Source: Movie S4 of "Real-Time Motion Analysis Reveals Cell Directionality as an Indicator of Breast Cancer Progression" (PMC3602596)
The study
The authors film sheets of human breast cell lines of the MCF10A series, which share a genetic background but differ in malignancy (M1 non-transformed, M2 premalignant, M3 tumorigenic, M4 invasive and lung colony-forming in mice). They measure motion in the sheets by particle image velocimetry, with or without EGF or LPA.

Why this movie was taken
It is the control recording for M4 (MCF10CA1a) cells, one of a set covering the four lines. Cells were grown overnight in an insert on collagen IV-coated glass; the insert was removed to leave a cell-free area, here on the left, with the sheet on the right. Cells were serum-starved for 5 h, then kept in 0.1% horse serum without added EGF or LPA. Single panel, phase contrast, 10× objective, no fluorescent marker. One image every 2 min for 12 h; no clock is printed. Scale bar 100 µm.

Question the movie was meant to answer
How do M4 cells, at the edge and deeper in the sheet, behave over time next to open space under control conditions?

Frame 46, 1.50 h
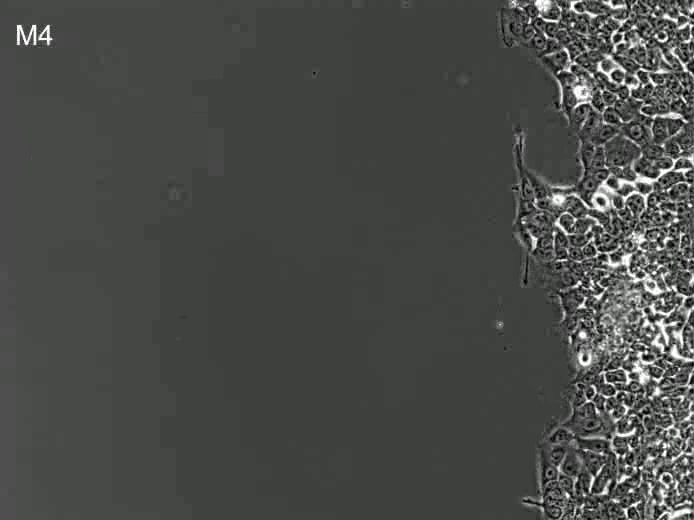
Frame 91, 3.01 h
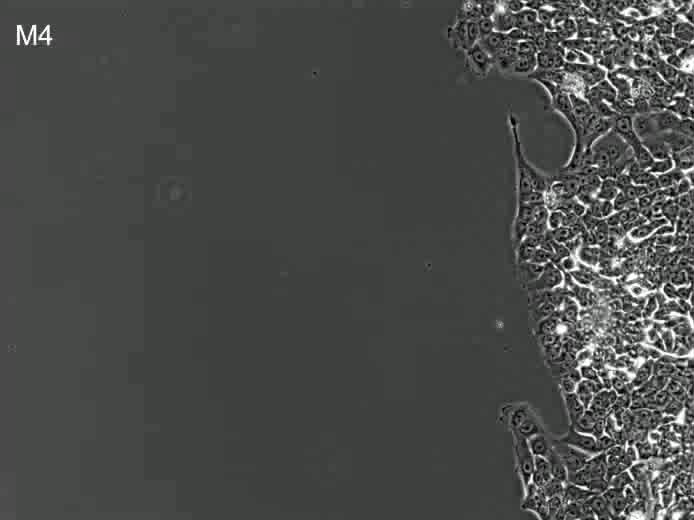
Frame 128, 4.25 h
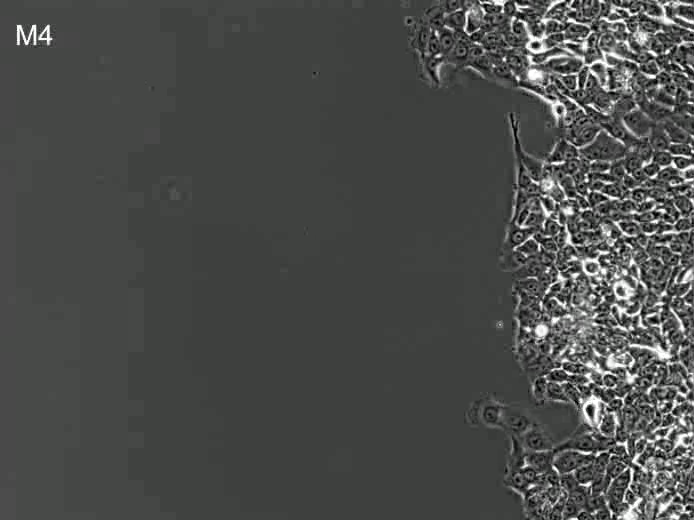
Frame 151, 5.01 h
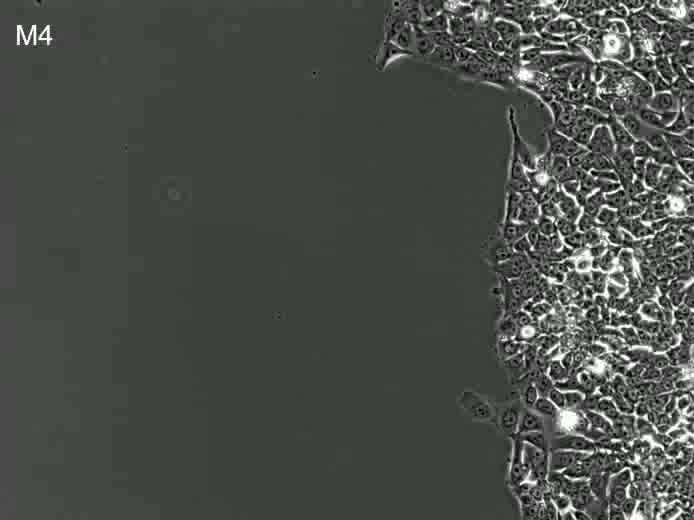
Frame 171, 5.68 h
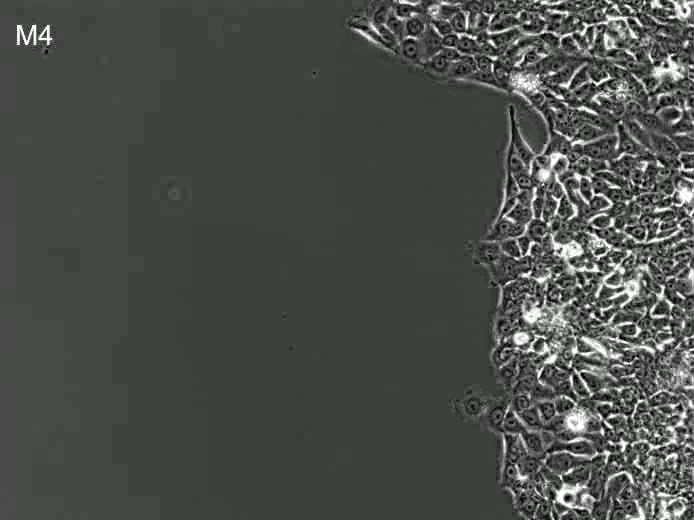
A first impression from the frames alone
One daughter of an early division may stay round for over 10 h while its sister re-spreads at once. Seen: an edge cell rounds at about 0.95 h and splits at about 1.24-1.30 h. One body flattens and the other stays refractile. Across the contact sheets a compact bright body can be followed from that site at 1.37 h through 3, 5 and 7.6 h, and it later takes on a ring-like look with a darker centre. It appears to be the long-lived round body beside the edge cell that divides at 10.6 h. It drifts outward with the sheet and neither spreads, divides nor breaks up. The notes treated the two ends of this track as separate objects. Established: in this sheet clear daughters usually flatten within tens of minutes. Inference: sisters may have had opposite fates, with one failing to re-adhere because it was pushed onto its neighbours, died after mitosis, or was engulfed or wedged by them. Identity between the sampled frames is not proven.

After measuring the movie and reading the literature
The "round daughter" was already there, slowly swelling
The bright round body is not a daughter cell that failed to flatten: both daughters of that one division flattened within about half an hour, and the body was already present as a small bright dot in the first frame and then swelled about threefold in width, for a reason this movie cannot settle.

First, what could not be tested: the nature of the body, its depth in the sheet and the cause of its swelling need dyes and confocal sections. Sister re-spreading was scored for one division only.

The claim was that one daughter of an early division stayed round for over ten hours while its sister flattened. Frame-by-frame viewing rejects it. An edge cell rounds at about 0.95 h and splits at 1.24-1.30 h. One daughter loses its halo at once; the other keeps it longer but is flat within about half an hour. Bright pixels at the site fall from 198 to 26. So 2 of 2 daughters flattened, an ordinary short delay between sisters.

The long-lived body is a different object. It sits just above the dividing cell before, during and after division and goes back to the first frame as a small bright dot. Both of the first reader's refutation criteria are met. The later track does hold: patch correlation is high throughout (median 0.97), dipping below 0.7 only at three frames when the neighbour rounds and divides; there the two objects are separable by eye.

The body swells from about 8 µm to about 25 µm by eight hours, then levels off or shrinks slightly while its centre turns grey. Three trackers agree on growth before frame 280. A fourth, fixed-scale reading did not, because it locked onto the rim. Summed brightness rises several-fold, most growth precedes the slow 23% loss of sheet sharpness, and a static speck keeps its size, so defocus alone is unlikely.

It is not a general property. One of 7 tracks in M4+LPA clearly grew; 0 of 5 in M1 did so clearly, and the best M1 look-alike was constant; 0 of 50 shorter tracks in M3 did. M2 is untested. Two unchecked fragments in the main movie also rose.

A fluid vacuole or sealed pocket is the best guess, with a dead-cell remnant as main rival; both are inference. Entosis fits poorly because the inner cell starts large and shrinks. The nearest paper opened describes phase-bright vacuoles growing for hours under osmotic or ionic stress in other cells.

The source paper's searched text and nine opened figures report mitosis counts and sheet motion, not this. The finding as stated is a linking error between sampled frames and scores low.

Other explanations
(a) Daughter that stayed round (first reader): below 2%; checks.
(b) Dead cell, apoptotic body or engulfed remnant that swells: about 25%. For: bright debris and round bodies are common here, and round cells persist for hours in M4+LPA. Against: begins at about 8 µm and enlarges smoothly.
(c) Entosis: about 5%. An internalised cell starts cell-sized and shrinks; this body starts small and grows.
(d) Small cell-free hole: about 8%. Against: a true hole in this movie has a thin rim and near-background interior.
(e) Particle leaving focus: about 8%. For: sheet sharpness falls slowly by 23% (3025 to 2322) over the movie, so some focus or density change is possible. Against: summed brightness rises several-fold, most growth comes before frame 100 when sharpness is flat (3025-3259), and a static speck in M4+LPA stays 11-13 µm.
(f) Dense or lipid droplet: a few percent.

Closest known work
Nearest opened: PMC11599563 (passages read). Same: phase-bright watery vacuoles that grow for hours and can be very large. Differs: hypotonic or ion-loss treatment, often many per cell, 3T3, HeLa, HEK and chondrocytes.
PMC5624876 (passages read): entosis in adherent MCF7 and A431, 1.5-2% of cells, lasting many hours. Same: long-lived round body in a breast-cell monolayer. Differs: inner cell begins cell-sized and shrinks.
PMC6169148 and PMC4329815 (abstract openings only): drug- or gene-induced macropinosome vacuoles.
Left as new: only that one such body swelled without osmotic or drug treatment in M4 cells; no direct match was found in two searches, and its identity is unproven.

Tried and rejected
Two all-frame blob searches timed out. The first linker also followed moving texture and fixed annotation text; its counts are not used. A check's later M4 diameters (rim-locked) and a check's first 20 frames (captured neighbours) were discarded, each covered by the other. The M1 inclusion that looked like a grower by eye was constant from frame 61. A looser search found the body again as positive control; in the same movie 2 other track fragments rose (13.1 to 20.8 µm, r=0.89; 6.9 to 12.3 µm, r=0.77). They were not checked by eye, so the body may not be the only grower. That search ended before finishing M2.

